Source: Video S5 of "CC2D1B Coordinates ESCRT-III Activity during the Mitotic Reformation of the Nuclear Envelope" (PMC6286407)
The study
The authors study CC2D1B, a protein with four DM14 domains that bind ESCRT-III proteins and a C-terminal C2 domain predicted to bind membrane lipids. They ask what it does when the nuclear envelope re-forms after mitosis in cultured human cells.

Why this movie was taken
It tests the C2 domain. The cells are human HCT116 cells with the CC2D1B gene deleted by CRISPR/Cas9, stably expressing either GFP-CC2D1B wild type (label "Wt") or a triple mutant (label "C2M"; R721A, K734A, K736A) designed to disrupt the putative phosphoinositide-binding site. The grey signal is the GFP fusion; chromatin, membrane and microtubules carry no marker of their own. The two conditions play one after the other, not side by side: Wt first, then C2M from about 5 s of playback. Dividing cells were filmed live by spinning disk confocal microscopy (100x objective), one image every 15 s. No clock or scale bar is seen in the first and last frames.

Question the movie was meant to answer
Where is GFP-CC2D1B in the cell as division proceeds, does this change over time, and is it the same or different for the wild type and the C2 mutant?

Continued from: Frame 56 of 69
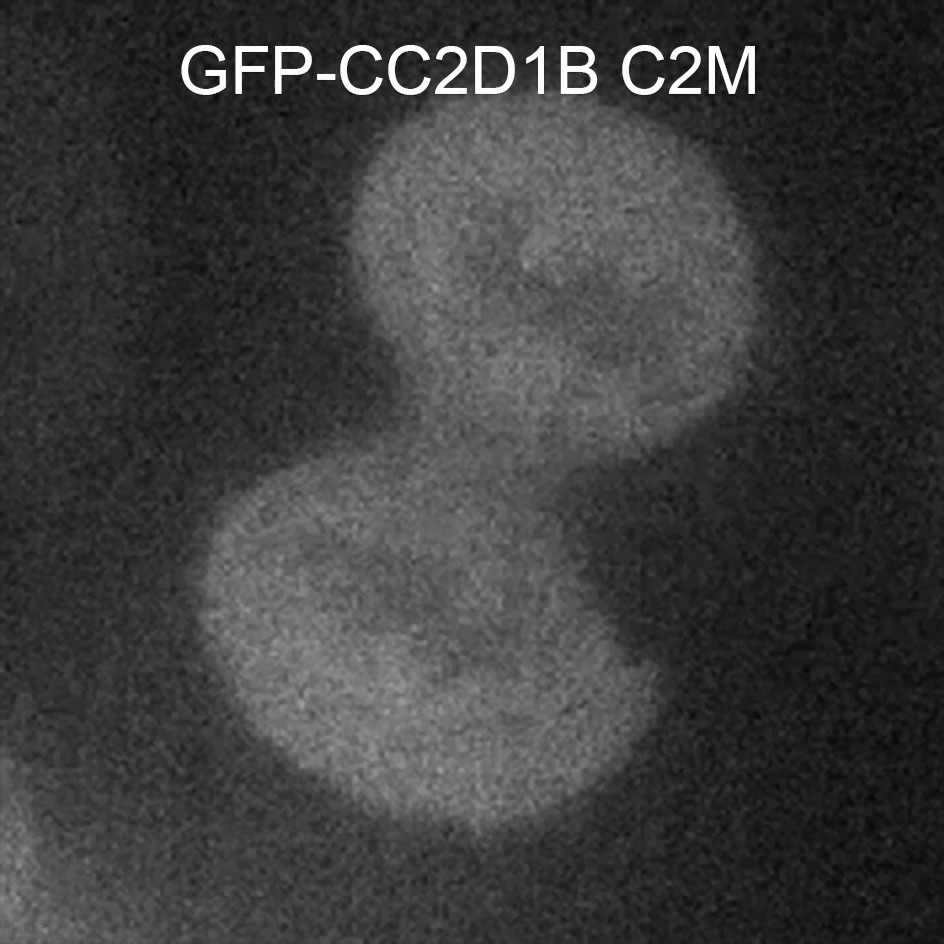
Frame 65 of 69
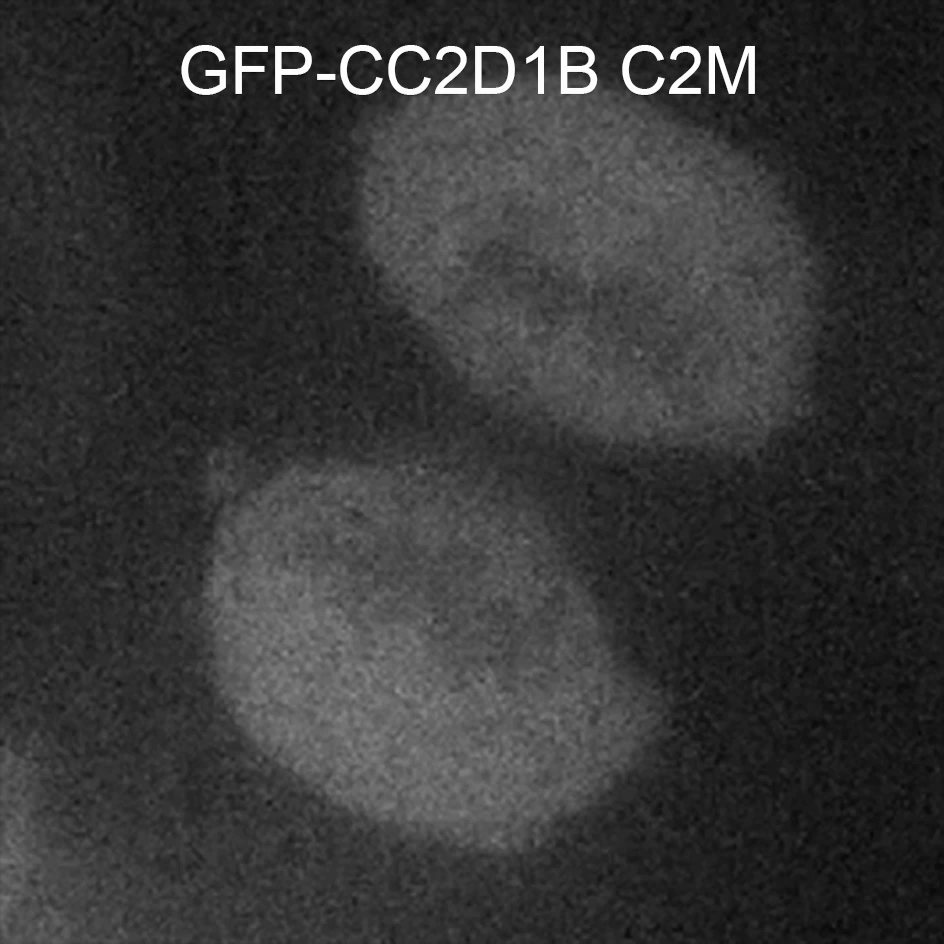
C2M passes through furrow closure without visibly gathering at either chromosome set. The furrow thins the remaining bridge quickly, and over the last few frames only a dark gap separates the daughters in this plane. A thin midbody bridge probably still links them, since abscission usually comes much later. Both daughters lengthen along the new division plane, and each briefly pushes out a small cortical bleb, probably as cortical tension rebalances.

The brighter patch in the first set's hollow fades within a few frames as the excluding zone straightens, leaving no focus. This favours cupped cytoplasm, though a weak, brief recruitment cannot be ruled out.

Wild-type protein had completed its bursts and left chromatin while its bridge was still open, so a recruitment window still to come is now unlikely. The C2 site therefore appears necessary for visible recruitment, with misfolding or missed weak foci as alternatives. Chromatin zones still exclude C2M, which does not reveal whether their envelopes sealed.

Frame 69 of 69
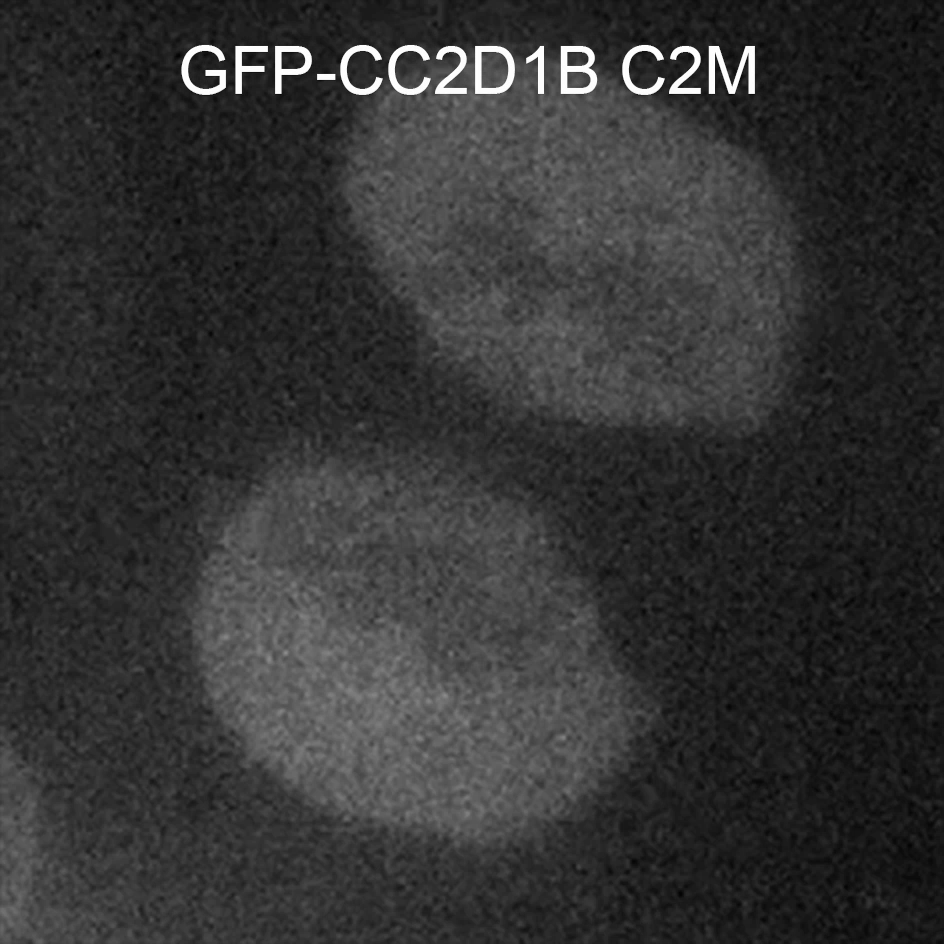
C2M remains soluble to the end of the movie, and neither daughter gathers it into a focus, streak or rim around chromatin. The chromatin zones still partly exclude it, but their edges grow less distinct. The young nuclei may be expanding as chromatin loosens, though the dim signal and slight focus drift could look the same.

The daughters stay separated in this plane and change little in shape. One pushes out a faint bleb on its outer side and loses it within about 45 s if each frame is one exposure, while its sister's older bleb fades. This probably reflects a cortex still settling after furrowing.

Across the two cells, wild-type CC2D1B visits chromatin in brief, scattered bursts before the furrow closes, whereas C2M never visibly does. The simplest reading is that ESCRT-III-binding DM14 domains need the C2 site, probably through membrane contact, to place CC2D1B there. One cell per condition cannot exclude misfolding or weak, masked foci, and envelope sealing itself was not measured.

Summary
As a human cell leaves mitosis, ER membrane wraps each chromosome set, and in other work ESCRT-III seals the holes left around spindle microtubules. CC2D1B could couple membrane to ESCRT-III through its C2 and DM14 domains. Times assume one 15 s exposure per movie frame.

Wild-type CC2D1B starts diffuse in late anaphase (frame 1). Within about 2 min it gathers in foci around both chromosome sets (frame 10). Bound signal peaks near 4 min (frames 16–18), although single sites gain and lose protein within about a minute. An arc on one set's pole-facing side becomes a beaded line (frames 22–24), then bound signal drops by about 70% in under a minute (frames 24–27). The last foci go by 8 min (frame 33), while a bridge still joins the daughters.

In a second cell, C2M also starts diffuse in anaphase (frame 34), with a slightly shallower furrow. It stays soluble as the furrow passes every width at which wild type formed foci (frames 43–57) and until the daughters look separate (frames 63–69, about 7–9 min). A general failure of mitotic exit therefore does not explain its lack of recruitment.

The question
Wild-type CC2D1B moves from the cytoplasm to transient foci around both chromosome sets, then leaves; most of it stays soluble throughout. C2M stays soluble and forms no lasting focus, streak or rim. Localization therefore differs between the two.

The movie answers the location question clearly for these two cells: frames 1, 10–28 and 33 show wild-type arrival and departure, and frames 34–69 show C2M without it. Foci with wild-type contrast relative to cytoplasm would mostly have been visible in the C2M cell; dimmer ones, especially early, might not. It answers only partly why. The result supports a need for the C2 site, but one cell per condition and possible misfolding leave alternatives. In a companion movie, apparently of the wild-type fusion, a control cell forms similar foci and a CHMP7-depleted cell forms no comparable rim of foci, so ESCRT-III is probably needed as well. Phosphoinositide binding, ESCRT-III and envelope sealing are not seen here, and since the study reports that CHMP4B stays about 5 min longer, loss of CC2D1B should not be read as sealing.

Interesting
1. Wild-type sites shift with time: pole-facing foci and the arc dominate first, while furrow-facing foci are among the last to leave. Different envelope regions may be processed on different schedules. A companion movie with microtubules visible also keeps late foci at the tips of the central spindle bundles. Confidence is moderate, because one focal plane can hide sites. Fast volumetric imaging with chromatin, microtubule and CHMP4B markers would test it.

2. Both chromosome sets begin recruitment within about a minute, yet individual sites flicker independently. A cell-wide cue may license recruitment: CDK1 is known to hold back CHMP7 assembly until mitotic exit (PMC8324300). Local membrane arrival or microtubule removal could then time each site, although CHMP7 assembles with normal kinetics without microtubules (PMC8324300). The pattern is fairly clear, but the cause is a guess. CDK1 inhibition at a defined time should shift onset; nocodazole or spastin depletion would show whether microtubules set site lifetime.

3. Wild-type protein shows no clear enrichment at the narrowing bridge while it visits chromatin. CC2D1B may serve the envelope selectively, even though ESCRT-III also acts in abscission. Confidence is low, because the wild-type sequence ends before abscission. Longer imaging with midbody and CHMP4B markers would test it.

